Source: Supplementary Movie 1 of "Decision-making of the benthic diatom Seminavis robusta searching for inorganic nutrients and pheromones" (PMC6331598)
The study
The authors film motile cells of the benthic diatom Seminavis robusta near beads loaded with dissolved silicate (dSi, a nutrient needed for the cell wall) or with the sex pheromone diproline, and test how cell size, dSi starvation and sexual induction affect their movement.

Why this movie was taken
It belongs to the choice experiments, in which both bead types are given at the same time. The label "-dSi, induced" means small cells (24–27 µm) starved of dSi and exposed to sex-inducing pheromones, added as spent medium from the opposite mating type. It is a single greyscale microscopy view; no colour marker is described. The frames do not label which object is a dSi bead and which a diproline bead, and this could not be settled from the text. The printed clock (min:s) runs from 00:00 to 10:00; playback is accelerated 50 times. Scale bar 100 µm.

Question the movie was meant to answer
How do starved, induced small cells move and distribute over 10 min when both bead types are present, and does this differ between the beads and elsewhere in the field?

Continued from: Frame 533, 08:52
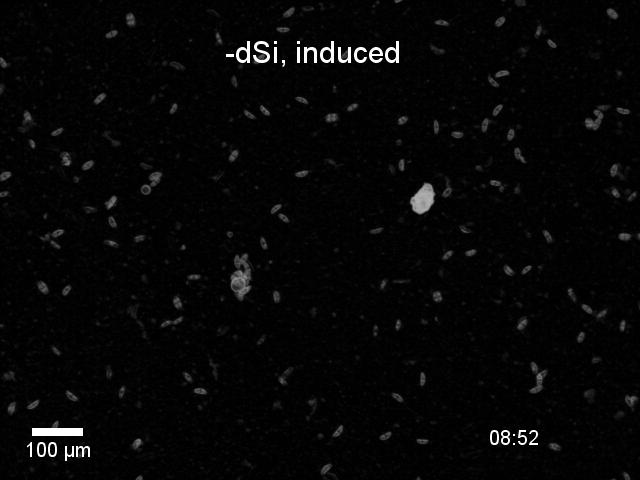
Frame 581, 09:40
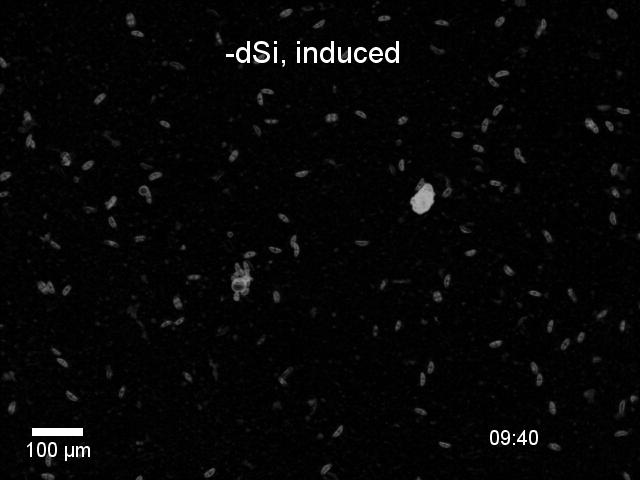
The larger sphere keeps most of its crowd, but exchange now tips slightly toward loss. One cell leaves the right flank after about 09:00, glides off at 3–6 µm/s, and by 09:36 has paired with another cell some 140 µm away without turning back. The sphere scarcely moves, which suggests that its cells' raphe tractions no longer pull together in one direction. The loop above it opens into projecting cells, one pokes out below, and the cell at the loop's tip now sits apart, about 65 µm above the centre.

At the smaller sphere, one cell keeps contact throughout: it slides off its neighbour, round the right side by 09:20–09:28 and down to the lower right by 09:40. The sphere shifts about 5 µm meanwhile, probably pushed by raphe traction. This contact lasts about a minute, longer than earlier ones there, but still recruits no crowd.

Elsewhere, contacts turn over. In the right half, a cluster of about four releases two cells after 09:16, leaving an end-to-end pair. Near the bright body, a cell approaches, reverses around 09:08–09:16 and runs away at about 3 µm/s, while another, probably from above, reaches its edge. Visits to this probable dSi bead still come one cell at a time.

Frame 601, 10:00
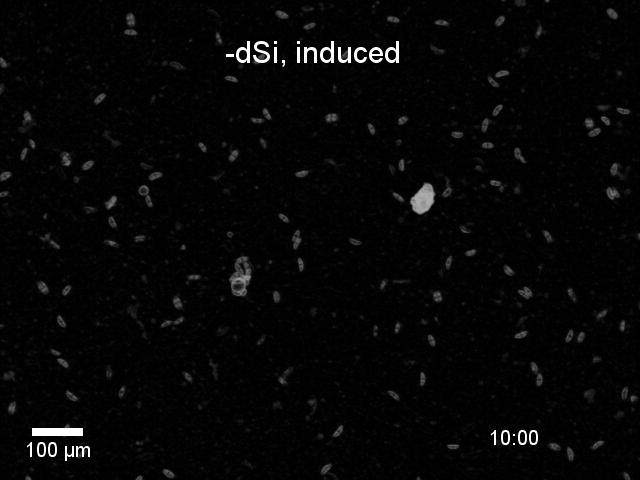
The larger sphere ends the movie still holding its cells by local search. The one about 65 µm above it glides back and joins the projecting cells, which close into a loop again by 10:00, while the cell poking out below folds against the rim. Another nearby cell instead joins a pair more than 100 µm away, and one of those three leaves within seconds, so exchange continues without clear growth.

The smaller sphere's lone cell slides down until only its tip stays at the edge, and it remains there at 10:00, so one cell is kept but no crowd forms. At the bright body, a cell slides along the upper left edge and leaves to the left.

Farther right, one cell glides about 65 µm at roughly 4 µm/s into a side-by-side contact, too brief to call mating, while an end-to-end pair parts.

Over 10 minutes, lasting accumulation occurs only at the larger sphere, probably a diproline bead, while the probable dSi bead gains nobody for long. This fits diproline biasing the search of these induced cells, perhaps aided by adhesion, and agrees with the paper's own description of the movie as attraction to a diproline bead.

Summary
Starved, induced *Seminavis robusta* cells glide along their long axis, probably by raphe mucilage and actin-myosin traction, at about 2–7 µm/s, with pauses, pivots and reversals. Some move throughout, while many stay put from 00:00 to 10:00. A few cells lie beside the larger sphere, probably a diproline bead, at the start, and cells pass both spheres without lasting gain until about 02:02. The first modest gain at the larger sphere comes by 02:30. The crowd partly disperses at 03:22, re-forms by 04:04, and reaches about seven close cells at 05:02, eight to ten at 05:44 and perhaps 10–12 soon after 06:00. It then persists without further growth, with a slight loss after 09:00, as cells leave, reverse and return, while the crowd probably drags the sphere, mainly from 06:48 to 08:32. The smaller sphere receives passing contacts and one cell that returns at about 08:40 and stays. The bright irregular body, probably the dSi bead, receives single visitors only. This fits a local cue biasing reversals, though cell-to-cell adhesion may help hold the crowd.

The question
Movement and distribution differ by place. Around the larger sphere cells gather, search locally and stay; elsewhere, cells meet and part without building a lasting crowd, and at the bright body they come one at a time and leave. Comparing 00:00 and 02:02 with 05:02, 07:10 and 10:00 shows this best. The beads are unlabelled, but their identities can be inferred: dSi is usually loaded on aluminium oxide grains (PMC4742965) and diproline on resin beads (PMC7865345), the paper describes this movie as attraction to a diproline bead, and in its companion movie starved but uninduced cells gather at a similar irregular body, described as a dSi bead, and ignore the spheres. Induction thus appears to shift the choice from silicate to pheromone. The inference rests on one crowded bead per movie. There is no silicate-fed or blank-bead control here, the larger sphere began with neighbours, and overlap prevents exact counts. The smaller sphere, with roughly a quarter of the larger one's volume if solid, may be a weaker source or an unloaded bead.

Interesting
1. Cells probably haul their targets. The larger sphere ends roughly 75 µm from its start, while stationary neighbours hold position, and a single cell passing beneath the bright body shifts it by 15–20 µm at 00:50 and again at 01:04. Cells could thus displace a cue source. I am fairly confident of traction, since shifts coincide with contact and approach gliding speed, but flow or a weakly attached bead may contribute. Inhibiting actin, or tracking blank beads with and without cells, would test this.

2. Part of the population never visibly moves. These cells could be dead, poorly attached, arrested or unresponsive, which would dilute population averages. Their immobility is clear; its cause is not. Viability staining and longer tracking, followed by re-feeding or fresh pheromone, would separate these options.

3. The crowd stops growing soon after 06:00, and some cells extend outward in a loop (08:52, 10:00) rather than spreading around the rim. Limited space, cue depletion or mucilage linking cells could explain this. My confidence is low, given overlap. Mucilage staining, replacing the bead, and varying bead size and load would discriminate.

